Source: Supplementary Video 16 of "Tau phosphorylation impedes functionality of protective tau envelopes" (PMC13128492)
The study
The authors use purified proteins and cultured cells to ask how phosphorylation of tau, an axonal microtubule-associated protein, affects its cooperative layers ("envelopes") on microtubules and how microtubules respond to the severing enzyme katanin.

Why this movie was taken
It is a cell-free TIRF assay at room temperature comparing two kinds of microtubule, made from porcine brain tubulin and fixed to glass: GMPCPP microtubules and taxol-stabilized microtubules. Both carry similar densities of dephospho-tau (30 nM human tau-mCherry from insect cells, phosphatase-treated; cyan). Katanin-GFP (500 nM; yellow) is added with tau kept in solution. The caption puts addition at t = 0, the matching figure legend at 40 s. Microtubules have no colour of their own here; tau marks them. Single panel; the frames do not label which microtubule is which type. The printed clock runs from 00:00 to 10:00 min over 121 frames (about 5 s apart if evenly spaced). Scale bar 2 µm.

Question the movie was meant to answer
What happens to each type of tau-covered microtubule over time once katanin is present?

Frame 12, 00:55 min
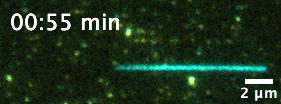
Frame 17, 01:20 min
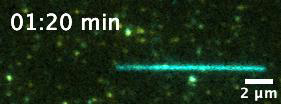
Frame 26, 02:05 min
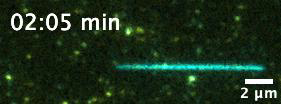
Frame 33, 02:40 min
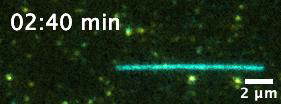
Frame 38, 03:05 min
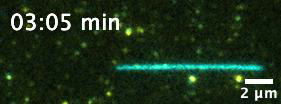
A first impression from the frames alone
Tau-coated survivor shortens almost linearly from one end while its interior is never cut. Seen: the right tip moves in by about 1.2 µm between roughly 01:00 and 10:00, while the left tip moves about 0.3 µm and glass spots do not move inward with it. The pace is about 2 nm/s, with no large steps, no visible katanin at the tip and continuous tau behind it. Established: katanin can speed loss from ends of taxol microtubules without tau at a similar pace, an activity that does not need the tubulin tails (PMC6618852, cited in the notes). Inference: tau organization may block tail-dependent severing of the wall but leave end removal nearly unimpeded, so katanin's two activities are separated on one lattice. The better-covered end loses most, so polarity or end structure may matter more than tau density. Tau leaving a bare tip, or spontaneous loss, remains possible.

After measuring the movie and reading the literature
Tau-protected microtubule still erodes steadily from one end
A single tau-coated, taxol-stabilized microtubule that showed no visible cut by the severing enzyme katanin still lost about 1.1 micrometres from one end in nine minutes, a boundary loss that the paper itself describes and marks with an arrow at this very tip.

The tests that would settle the cause are missing. No movie here offers a matched run without active katanin, no tubulin label is shown in this field, and polarity is unmarked. What follows separates what is seen from what is guessed.

After katanin arrives, the two microtubules part ways. The upper one, marked GMPCPP in Fig. 5d, fills with katanin and is gone within about a minute. The lower, taxol-stabilized one keeps its tau and shows no cut, yet its right end creeps inward for the rest of the movie.

That observation holds. With drift removed, the right tip moves at 2.26 nm/s, at the same pace in both halves, for a net 1.12 µm. A straight line fits as well as a curve. The left end loses about 0.3 µm, near the limit of measurement. The interior never develops a lasting gap: its darkest place is the tau-poor left side from the outset, and it does not deepen. Katanin is not enriched at the tip and does not light up any stretch beyond it, though its channel brightens slightly on the uncut wall.

Tip retreat repeats in 2 of 2 taxol microtubules: in Video 15, with phospho-tau, the left end retreats at 2.8 nm/s. But the rest of the first reader's headline does not repeat. That microtubule is cut inside from about frame 93, and the authors arrow both its ends. 'Never cut' and 'from one end' are each 1 of 2.

The best reading is slow, katanin-driven disassembly from the open boundary of the envelope. Had tau merely withdrawn, bare taxol lattice should have glowed with katanin and vanished, as elsewhere. Spontaneous loss is less likely, since taxol microtubules without katanin shortened about tenfold more slowly in another laboratory, but that is not a matched control.

This is what the authors report. Fig. 5d places an orange arrow at this tip, its legend says disassembly proceeds mainly from boundaries with occasional internal cuts, Fig. 5e averages the decline, and Extended Data Fig. 9 counts internal cuts.

The added idea, that tau separates katanin's wall severing from its tail-independent depolymerase activity, rests on one rate match with PMC6618852 (2.2 nm/s without tau), across different enzymes and doses. Small-scale severing at the envelope edge would look the same. 'Nearly unimpeded' and the role of polarity are therefore untested. I score the finding low: its core is already in print, at this tip, and only one microtubule's numbers are new.

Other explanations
1. Unresolved severing at the envelope edge rather than end depolymerization: the authors' wording is 'katanin severing from the boundaries'. A variant inside the best explanation, about half of its probability; 71 nm pixels and 5 s frames cannot decide.
2. Spontaneous end loss of taxol microtubules: about 13%. Against: 0.24 nm/s without versus 2.2 nm/s with katanin in PMC6618852. For: no matched control here, buffers differ, katanin is not seen at the tip, and the left tip's 0.5 nm/s is near that background.
3. Tau edge withdraws from a bare tip: about 8%. Against: no katanin glow beyond the edge, tau kept in solution. For: tau envelopes shrink at low nm/s after tau removal (Extended Data Fig. 3g), and tau near the tip dims.
4. Drift, bleaching or display: under 4%. Drift is 1.4 of 18 px and subtracted; the half-height fit is little affected by amplitude, and the left edge barely moves.
5. Which end loses more (polarity, tau density, attachment): undecided, one microtubule.

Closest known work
PMC13128492 (source; opened, checks and figures): same observation on the same microtubule. Left as new: only the per-end numbers (2.26 versus about 0.5 nm/s, linear) for one microtubule.
PMC6618852 (opened by keyword): katanin depolymerizes taxol microtubules without tau at 2.2 nm/s (2.7 without tubulin tails) versus 0.24 without katanin; needs neither tails nor ATP hydrolysis. Same: pace and loss of length. Differs: no tau, Xenopus p60 at 250 nM instead of katanin-GFP at 500 nM. Keywords for end polarity gave no match.
PMC13619133 (abstract opening only): phospho-tau and envelopes; katanin not mentioned there.
Source refs 12 and 13 (envelopes protect against severing) were not found in my searches and not read.

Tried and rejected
Katanin enrichment at the tip: not seen (no clear tip peak in Video 15). Stepwise loss: not seen. Lag after katanin: unresolvable. Katanin-free control from Video 4: tip fits jumped by tens of pixels, its 0.61 nm/s slope is discarded. Gap-edge rate in Video 15: too few pixels. Single-frame interior minimum of 0.46: tested with 12-frame medians; it is not a persistent gap and reflects the tau-poor left side. A check's bar read of 7 columns was wrong and replaced in a check.

